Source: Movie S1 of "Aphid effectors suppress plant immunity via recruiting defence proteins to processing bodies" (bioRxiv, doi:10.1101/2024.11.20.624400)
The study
The authors examine cathepsin B (CathB) proteins found in the aphid's oral secretions, which are delivered into plant cells during feeding. They express these proteins in plants and test where they go in the cell, which plant proteins they meet and whether they affect aphid reproduction.

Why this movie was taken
It is part of the basic description of where CathB6 is located in plant cells. CathB6 (catalytic domain) fused to GFP is transiently expressed in Nicotiana benthamiana leaves by Agrobacterium infiltration; pieces of living leaf are mounted in water and imaged by confocal microscopy (63x water objective). There is one panel and one channel: green is CathB6-GFP. The methods describe z-stacks through time; how they were projected is not stated. The printed clock runs from 00:00 to 21:00 over 15 frames, most likely minutes:seconds (about 1.5 min per frame), but the unit is not stated. Scale bar 30 µm. A white arrow marks a place the authors want the viewer to watch.

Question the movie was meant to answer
How is CathB6-GFP distributed within living leaf cells, and does that distribution change over time, and if so how?

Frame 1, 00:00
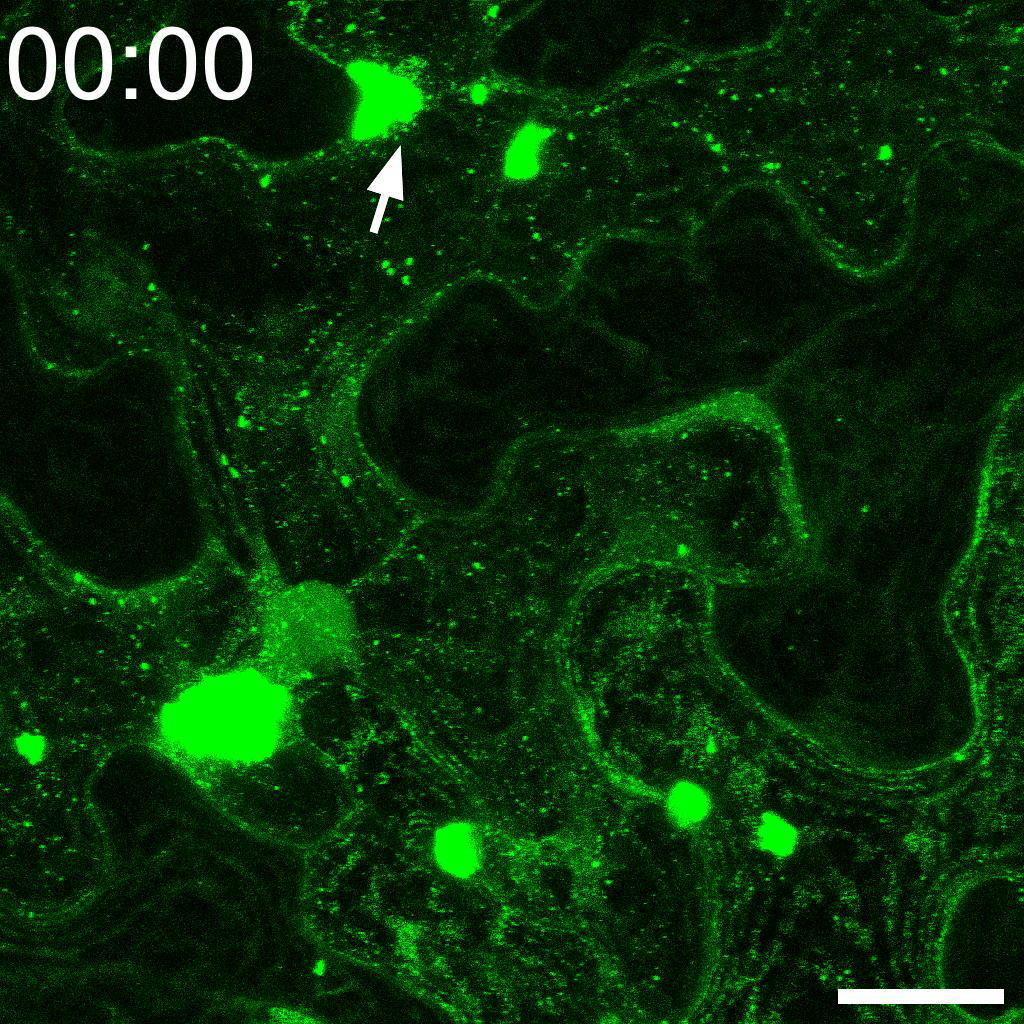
These are living epidermal pavement cells of a *Nicotiana benthamiana* leaf, lobed and interlocked, each with a large central vacuole that presses the cytoplasm into a thin layer against the wall. In such cells, myosins moving along actin normally keep organelles and cytosol streaming through this layer and through strands crossing the vacuole. Here the cells make the catalytic domain of an aphid protease, CathB6, fused to GFP. This stands in for protein that the aphid delivers while feeding; no aphid is present, and overexpression may itself promote clustering. The movie asks where the protein resides and whether its pools move, grow or merge.

At the start, CathB6-GFP occupies at least three pools. A weak diffuse pool outlines the cortical cytoplasm and leaves the vacuoles dark. Many small puncta are scattered through that cytoplasm. A few very bright bodies, roughly 7 to 23 µm across, hold much of the visible signal; they are saturated, so their internal structure is hidden. The arrowed body sits in cytoplasm at a cell margin, with puncta around it. A smooth, dimmer disc about 17 µm wide beside the largest body is probably a nucleus. The bodies could be condensates, aggregates or clustered compartments; one frame cannot separate these, or show whether puncta feed them.

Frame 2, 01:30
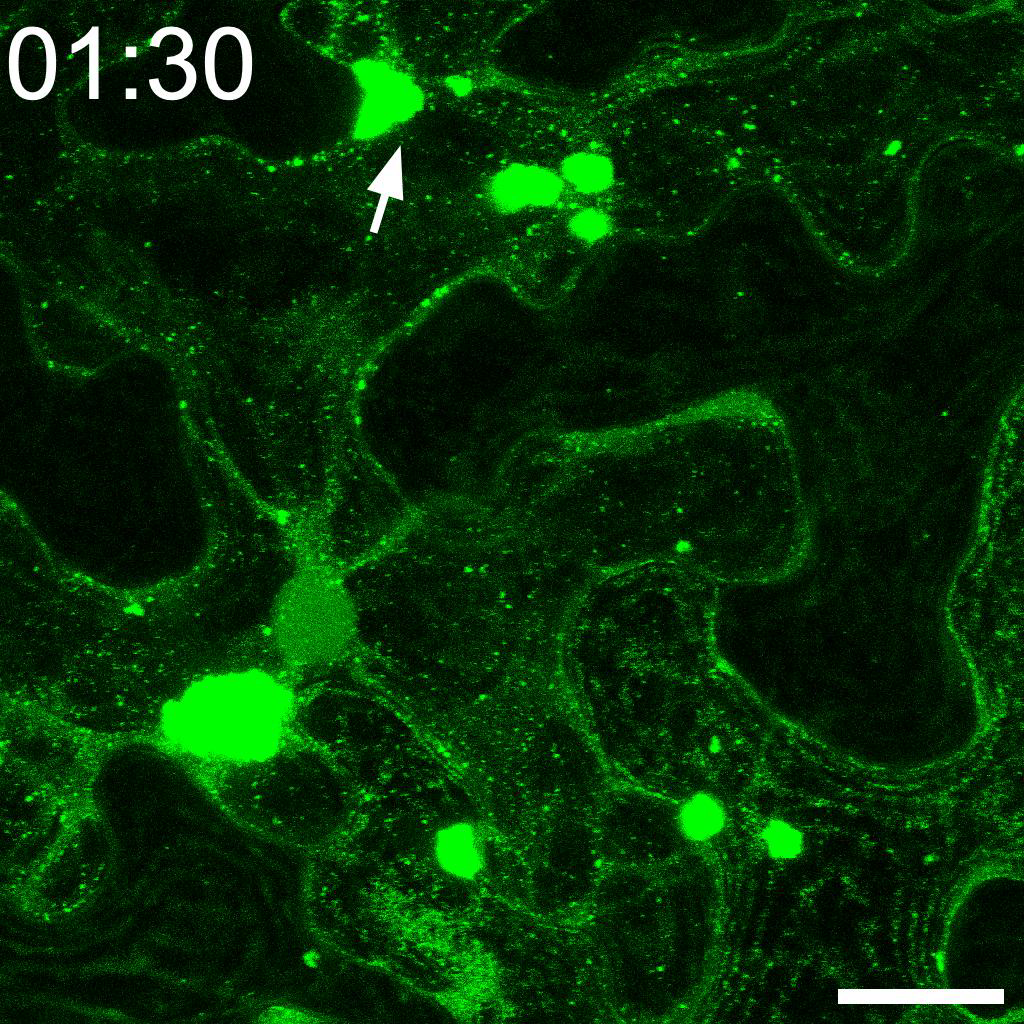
CathB6-GFP's large bodies are not all fixed: some travel within the cytoplasm while others stay put. Where one elongated body lay in the cell to the right of the arrow, three rounded bodies of about 7 to 13 µm now sit close together. Their combined area is much greater than that of the original, so simple fission does not explain them, and growth from small puncta in 90 s is unlikely. More probably, existing bodies were carried in by actomyosin streaming or came into the imaged depth; the interval is too long to trace each one.

The arrowed body and the largest body hold their places, perhaps wedged or tethered, while a smaller body now lies nearer the arrowed one without having joined it. The puncta are extensively rearranged, consistent with active streaming. Cytoplasmic strands now clearly converge on the smooth disc, strengthening its identification as a nucleus, with diffuse CathB6-GFP apparently inside.

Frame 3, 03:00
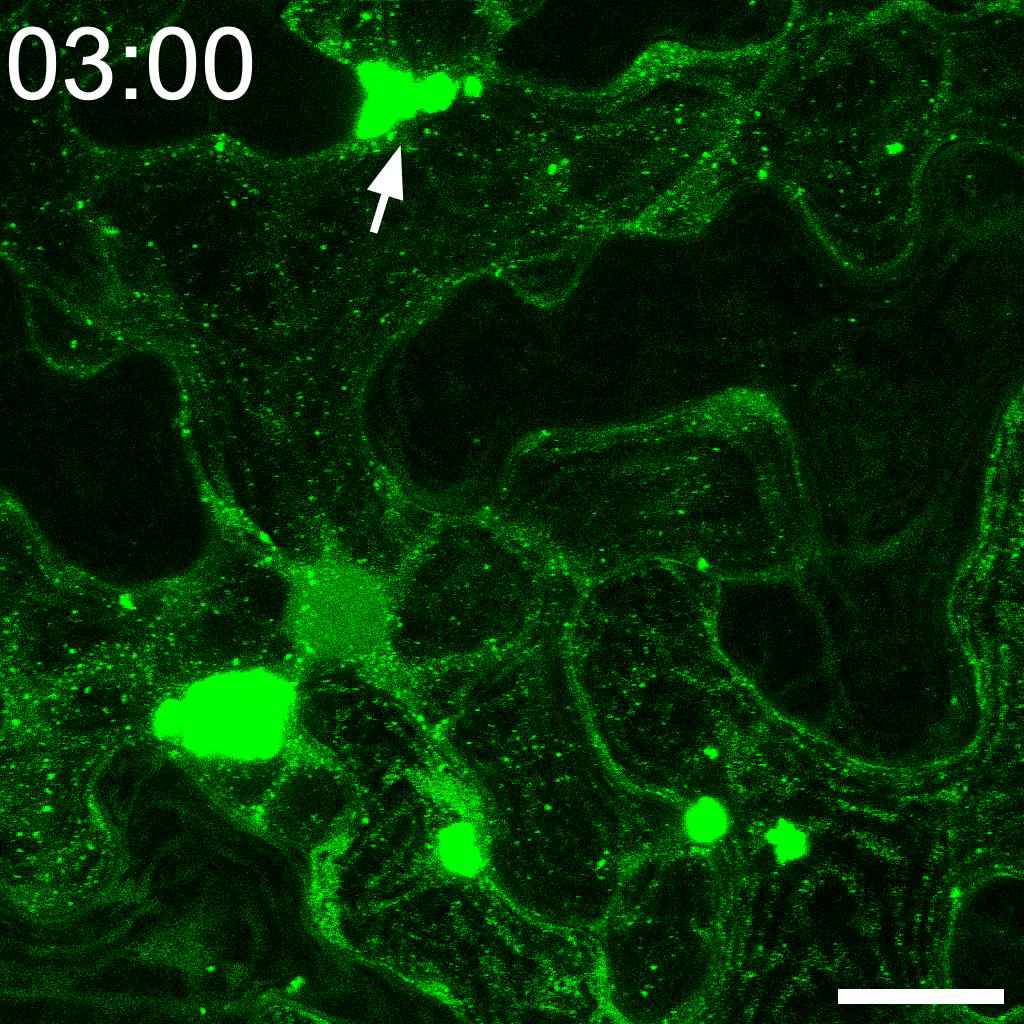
Mobile CathB6-GFP bodies are collecting against anchored ones. The arrowed body has kept its place but now carries a knob about 6 to 7 µm wide on its inner side, with a body of about 3 µm just beyond. That outer body matches the small neighbour seen earlier in size, so the knob is probably a different one: it adds roughly 30 µm² of projected area, against 9 µm² for the neighbour. Saturation hides any boundary, so this shows contact, not proven fusion. The largest body has also gained a small bulge.

The three-body cluster has gone. The knob is about the size of its smallest member (28 µm²), which may therefore have docked here, though it was not followed. The other two are not accounted for, and dissolving such large bodies in 90 s seems unlikely, so most probably they were swept away or left the imaged depth, which supports transport over local growth.

One body in the lower cells now has a knobbly outline, hinting at a cluster of smaller units rather than a freely rounding droplet. The nucleus has shifted about 5 µm while its cytoplasmic strands were rearranged, as expected in a streaming, living cell.

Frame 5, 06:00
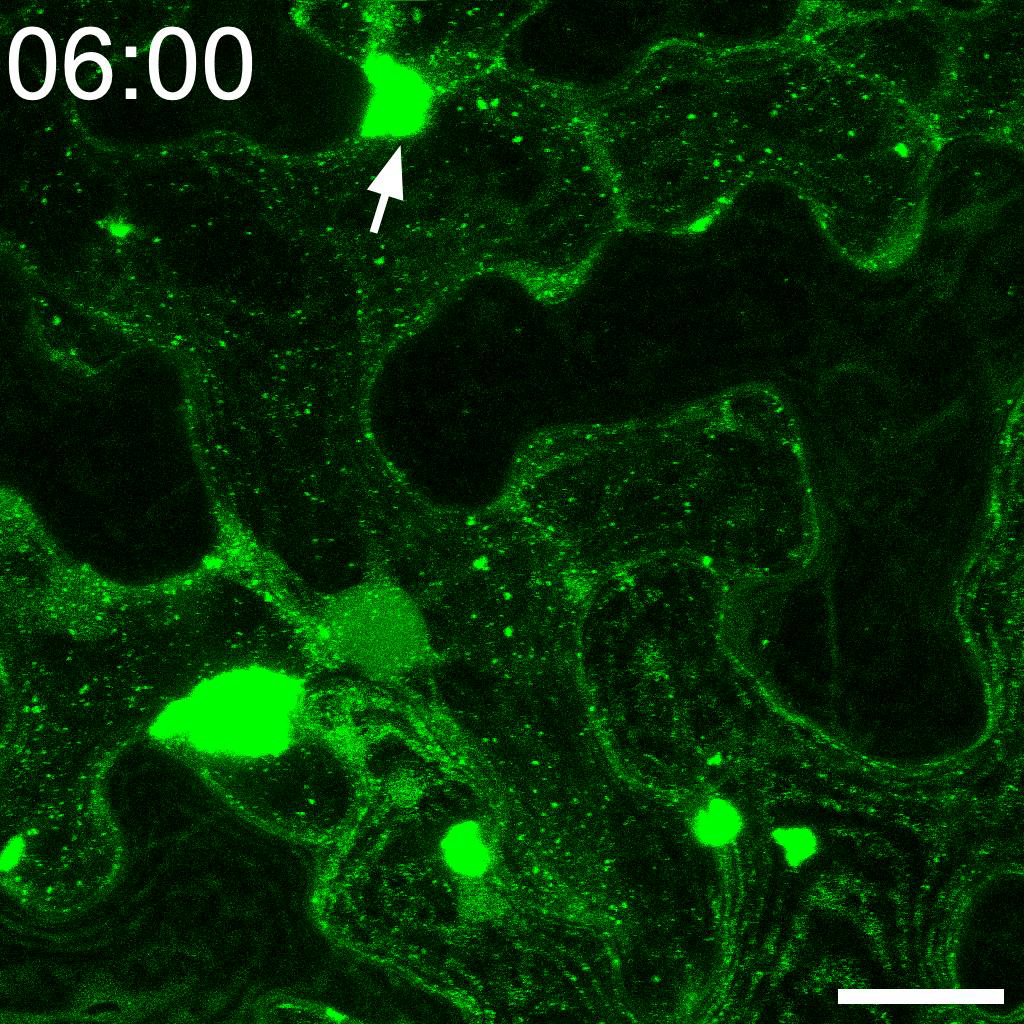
CathB6-GFP's arrowed body has taken in the knob that was pressed against it. The knob first broadened into a lobe at 04:30, then disappeared into one compact body about 12 by 16 µm. Its projected area, about 140 µm², is close to that of body plus knob and above the 118 to 120 µm² it had before contact, so the knob brought material in rather than being drawn out of the body. The 3 µm body beyond is no longer there, and its fate was not followed. This supports coalescence, but saturation still prevents proof that the contents mixed.

Reshaping over minutes suggests soft, deformable material, either a viscous condensate or a compacting cluster of compartments. The merged body stays angular, probably because vacuole and wall confine it. Similarly, the largest body's bulge has smoothed into a tapered end, and the knobbly body has simplified to a lobed one, weakening the case that it is a rigid cluster.

Cytoplasm keeps remodelling around these persistent bodies: the nucleus moved about 6 µm, mostly in the first 90 s, while a broad cytoplasmic bridge beside it appeared and then dispersed. Puncta remain abundant, so they are not visibly being depleted.

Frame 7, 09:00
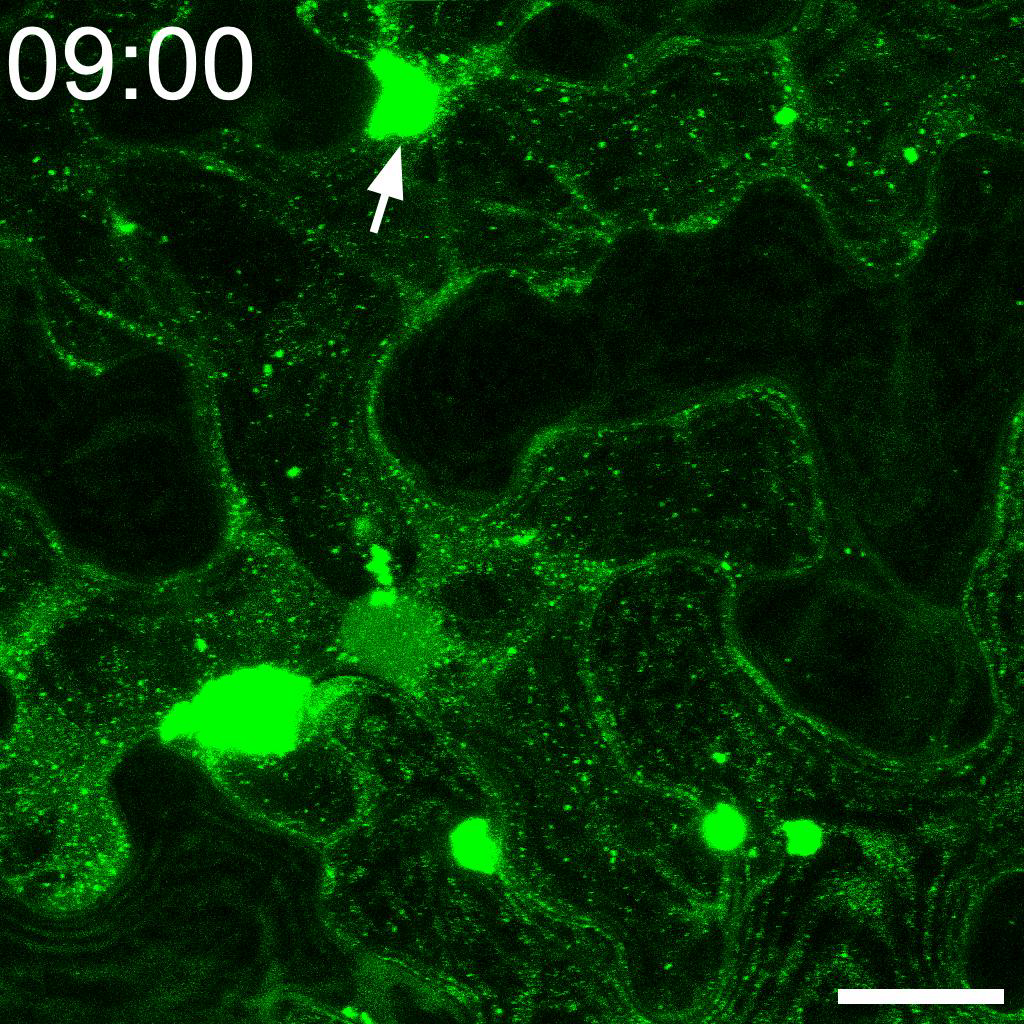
CathB6-GFP's anchored bodies keep changing outline while smaller ones keep travelling. The lobed body in the lower cells carried a ragged fringe of small particles at 07:30; by 09:00 the fringe and its long arm had gone, leaving a body about 6 to 7 µm across that still has one projecting corner. Its area barely changed, so particles passed by or loosely touched it without measurable uptake. This fits soft material, although a cluster of compartments could also tighten. Its round neighbour stays about 7 µm away, but the two may lie on either side of a cell boundary, so their separation says little about whether bodies can merge.

At the nucleus, a body of about 5 µm appeared on one flank at 07:30. By 09:00 a segmented chain ran from another part of the nuclear edge into the adjoining cytoplasm. This may be the same body, drawn out or broken up by streaming, or new arrivals along a strand. Another small body apparently moved 10 to 15 µm per interval in the cell to the right of the arrow.

The arrowed body neither clearly grew nor split, so its earlier union has persisted. A wedge of dense cytoplasm has gathered against the largest body on the side facing the nucleus, while puncta remain plentiful.

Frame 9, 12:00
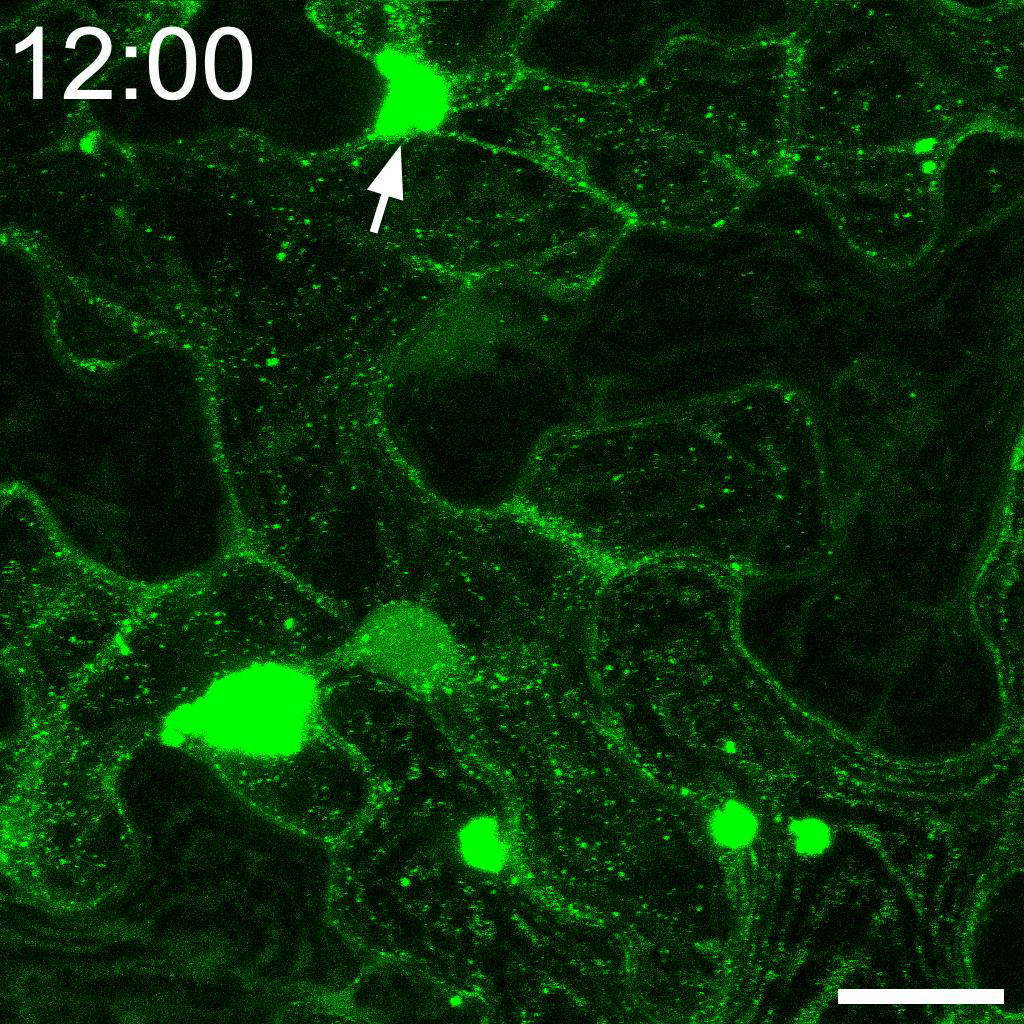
Streaming now carries smaller CathB6-GFP bodies away from the nucleus while the largest ones stay anchored. The segmented chain at the nuclear edge had left by 10:30, so its contact was transient and gives no sign of a stable nuclear association. A pair of bodies then appeared about 65 µm away, some 33 µm from the arrowed body, and was gone by 12:00. They could be pieces of the chain: the required 0.7 µm/s lies within the 0.6 to 1.5 µm/s mean speeds measured for streaming organelles in *N. benthamiana* (PMC4591342). Their identity is still uncertain.

In the cell to the right of the arrow, a body that sat on a strand until 10:30 is gone at 12:00, and two small bodies now lie close together where there had been one. The newcomer could be the body from the strand or a third one seen nearby at 10:30, each about 20 to 25 µm away. The two remain distinct.

The dense cytoplasm beside the largest body had dispersed by 10:30, and that around the nucleus has drawn from a broad sheet into narrow strands, leaving the nucleus sharply outlined and dome-shaped. The arrowed body persists without clear growth, and the largest has a small bead at its tapered tip. Coalescence is therefore occasional, and puncta still show no depletion.

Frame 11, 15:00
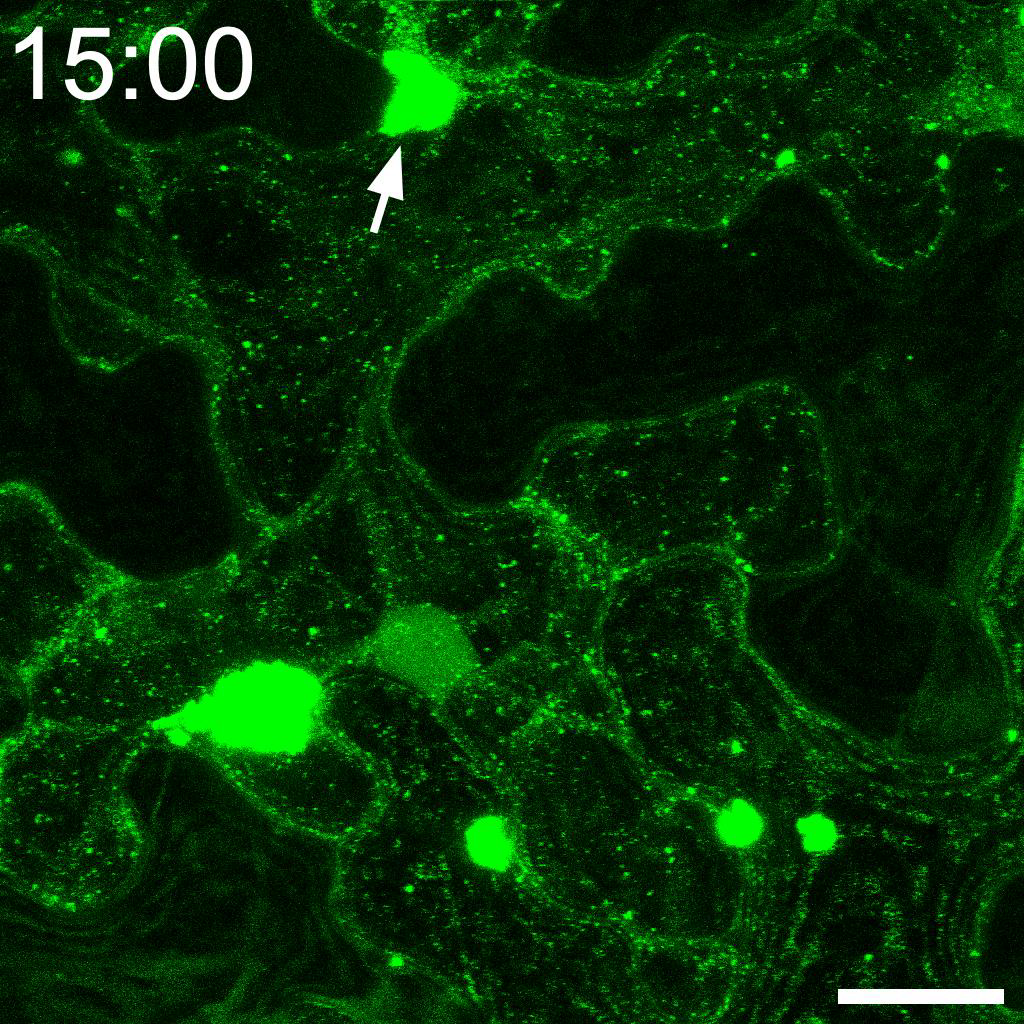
CathB6-GFP's largest body is now being reshaped at one end. Its blunt, knobbed tip held its form until 13:30, then by 15:00 was drawn into a narrow point, with a bead of about 4 µm almost detached beside it. A cytoplasmic strand leads away from the point, so streaming or actomyosin tension probably pulls the tail out while the bulk stays wedged. That fits deformable material, but the ragged tail also revives the possibility of a cluster of smaller units.

In the cell to the right of the arrow, the close pair separated. One body held its place while the other, if it is the same one, travelled about 20 µm by 13:30 and then only about 5 µm. Close contact is therefore reversible, and transport is stop-and-go.

The arrowed body and the lower round pair show no clear growth or merging, and puncta remain abundant. The nucleus keeps its domed, cornered outline, with strands leaving from the corners, so they are probably tugging on it.

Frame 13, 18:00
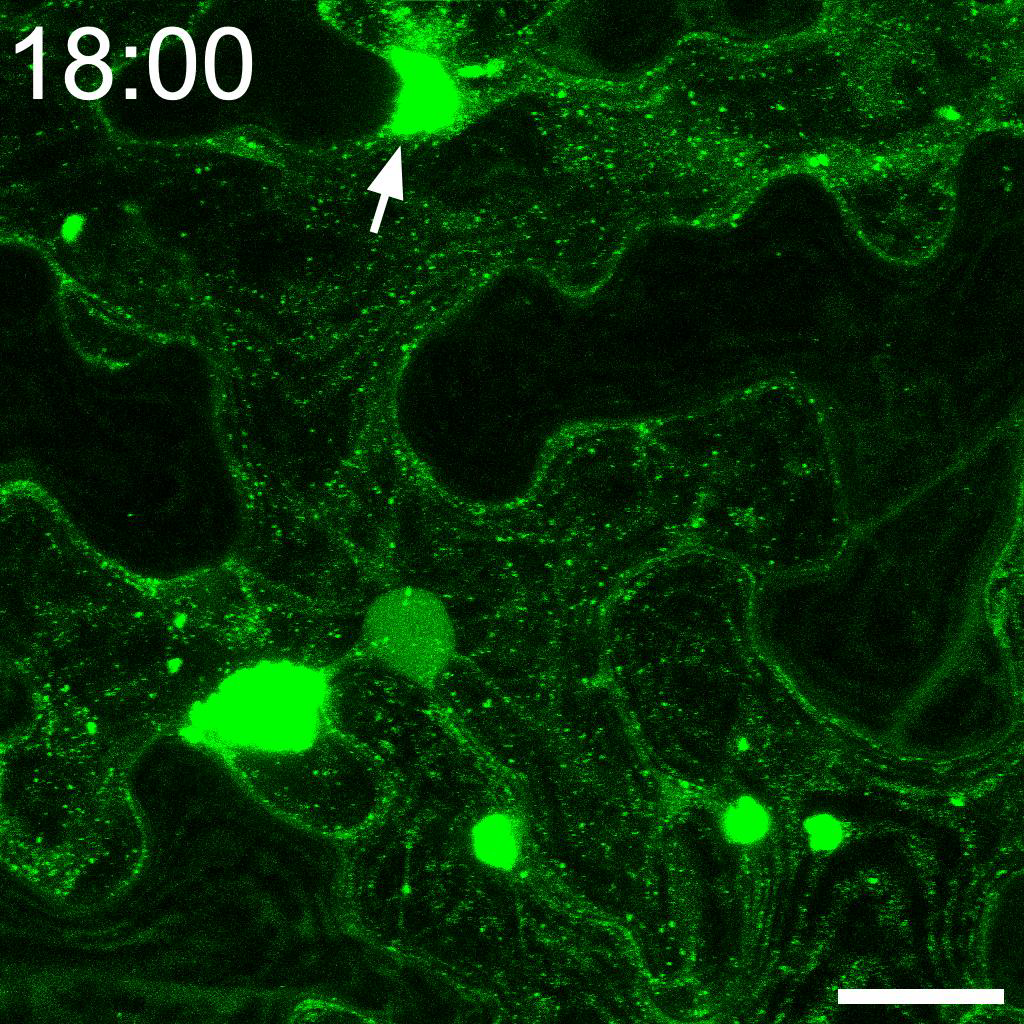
CathB6-GFP's largest body shortens its drawn-out end. By 16:30 the narrow point had receded by about 6 µm, and a bead at that end now sits flush with the body. The bulk kept its shape, so this may be recoil of soft material once streaming or strand tension relaxed. Part of the tip may instead have broken off, since small bodies lie nearby in the cytoplasm, but their origin cannot be traced.

Beside the arrowed body, an elongated structure about 8 µm long appeared between 16:30 and 18:00, still separated by a narrow gap. It is pinched in the middle, so it is probably two small bodies end to end. It was most likely delivered by streaming, though it could be a piece pulled away. The arrowed body itself shows no clear growth.

The nucleus has rounded and shifted about 4 µm, keeping a point only where a strand leaves it, so its angularity was reversible and probably tension-driven. The lower round pair remains separate and puncta remain plentiful: after the early merger, transport and reshaping dominate.

